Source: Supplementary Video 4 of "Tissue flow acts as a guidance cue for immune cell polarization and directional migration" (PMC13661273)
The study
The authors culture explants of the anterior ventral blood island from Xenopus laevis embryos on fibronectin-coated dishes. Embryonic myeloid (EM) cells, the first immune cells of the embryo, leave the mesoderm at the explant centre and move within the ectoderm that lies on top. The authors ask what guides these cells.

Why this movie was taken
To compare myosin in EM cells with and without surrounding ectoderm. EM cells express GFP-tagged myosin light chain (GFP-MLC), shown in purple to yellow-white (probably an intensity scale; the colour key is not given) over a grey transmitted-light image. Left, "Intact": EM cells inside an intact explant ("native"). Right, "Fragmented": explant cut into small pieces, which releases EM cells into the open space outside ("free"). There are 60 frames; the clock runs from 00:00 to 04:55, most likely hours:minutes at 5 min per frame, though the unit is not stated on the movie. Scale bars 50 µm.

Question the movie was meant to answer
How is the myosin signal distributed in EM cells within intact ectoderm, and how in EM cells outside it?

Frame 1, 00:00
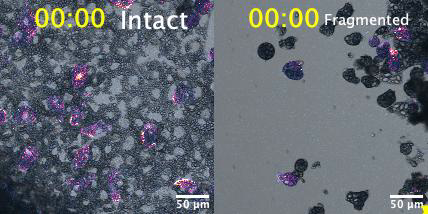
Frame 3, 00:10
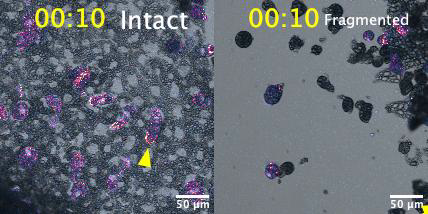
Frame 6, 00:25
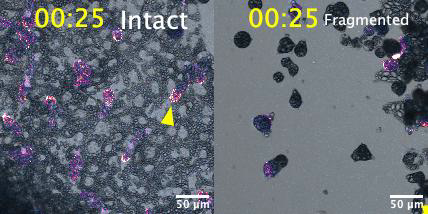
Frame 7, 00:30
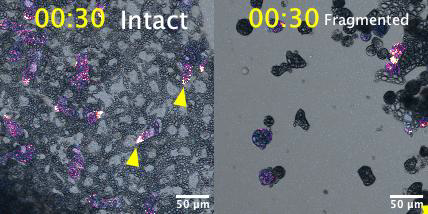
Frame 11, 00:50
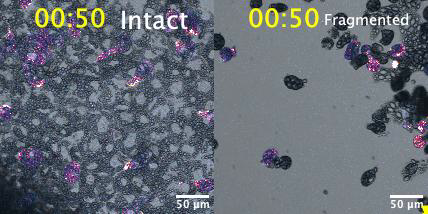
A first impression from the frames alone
A free labelled-unlabelled doublet appears to rotate in one direction. Seen: the partner lies up and to the side of the labelled cell at 00:00, beside it until about 00:50, obliquely below at 00:55, below at 01:00-01:05, on the opposite side at 01:15, and above that side at 01:20. Most of this turn, roughly half a revolution, takes about 30 min and has one sense. The labelled cell's myosin is mostly on its outer, free side at 01:15. Established: adherent epithelial doublets can rotate persistently when the two cells polarise differently. Inference: two EM cells may be crawling around each other, which would recast the 'leading myosin' of this cell as part of doublet mechanics.

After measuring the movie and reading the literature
Apparent cell-pair rotation is probably one cell towing
In one movie of free frog-embryo immune cells, one cell with a round, non-fluorescent body stuck to it seems to turn around that body, but the tracks of this single pair fit a cell making a U-turn and pulling its attachment better than two cells circling each other.

In the fragmented culture, one GFP-myosin-labelled embryonic myeloid cell moves through open space with a round, dark, non-fluorescent body attached. The first reader saw this pair turn in one direction and suggested that two immune cells crawl around each other. Everything below concerns one pair, sampled every 5 min.

The turn is real. I followed the pair for 27 frames. Its axis swings about 190 degrees clockwise between frames 12 and 17 and about 310 degrees over 130 min, without stage drift. It is not strictly one-way: 6 of 26 steps go back by more than 5 degrees, one of them inside the fast turn, and the bias is borderline (p = 0.06). After frame 17 the axis shifts only about 40 degrees in 50 min.

The pair is not spinning in place. It covers about 490 micrometres with the two bodies moving mostly in parallel. The labelled cell is in front in 18 of 23 larger steps: 5 of 9 before the fast turn, 5 of 5 during it, 8 of 9 afterwards. A trailer model in which it pulls the partner gives the axis with mean cosine 0.86; with roles exchanged, -0.57. In the fast turn alone the values are 0.66 and -0.31. Shuffled turns reach this asymmetry in 0.8% of trials and steady rotation in 5%.

Several results weaken this reading. Before the turn neither body clearly leads, and in frames 8-12 both models fit. Single-step turns are not predicted better than by a constant turn. The partner shows small protrusions in frames 24-27, so it may not be passive. A second pair, frames 41-44, moves sideways to its axis. I therefore put towing at about 65%, loose swivelling at 22% and active rotation at about 10%.

The myosin note did not hold up: the signal has no preference for the outer side, in line with the almost random distribution the paper reports for free cells.

None of three other pairs rotates: two in this movie and one in Video 6, each over few frames. Video 3 is too coarse.

The searched text and peer review file do not mention rotation or towing of free pairs; no figure was available. Amoeboid cells dragging adherent bodies is known from Dictyostelium. The partner's identity, its activity and the nature of the link are untested. Imaging many pairs every 30 s with both bodies labelled would decide.

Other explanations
1) Active mutual rotation, about 10%. For: net -316 deg, mostly one sense; a steady rotation reaches the leader difference in 5% of simulations. Against: reversals, stop after frame 17, long joint travel, leader asymmetry, 0 of 3 other pairs rotating. 2) Random swivelling of a loosely joined pair, both bodies possibly motile, about 22%. For: one-way bias only p = 0.06, weak one-step prediction, 5 of 9 before the turn, partner protrusions. Against: trailer fit beats shuffled turns (0.8%). 3) Drift, flow or splice, about 2%: speck static; free neighbours move in different directions. 4) Partner exchanged between frames, about 1%: a body of similar size is attached throughout, with frame 22 ambiguous.

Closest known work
PMC6364505 (opened by keyword): Dictyostelium cells pick up and drag adhering particles, even ones five times their size. Same: an amoeboid cell pulling an adherent body. Differs: species, and a cell-like body. Left as new: at most one example in a Xenopus embryonic myeloid cell. PMC9943890 (not opened, abstract opening): collective rotation of unconfined T84 epithelial colonies. PMC4686989 (not opened, abstract opening): model of coherent rotation of confined epithelial cells. Both concern groups, not free immune-cell pairs. No paper on rotating free myeloid pairs came up.

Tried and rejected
Stage drift. Partner as leader. Mutual rotation as the best reading. Myosin on the free side. Repeats in Video 3 (unresolved), Video 5 (no pair) and Video 6 (no rotation). One-step turn prediction did not discriminate. The second pair in the main movie does not support towing as a general rule.

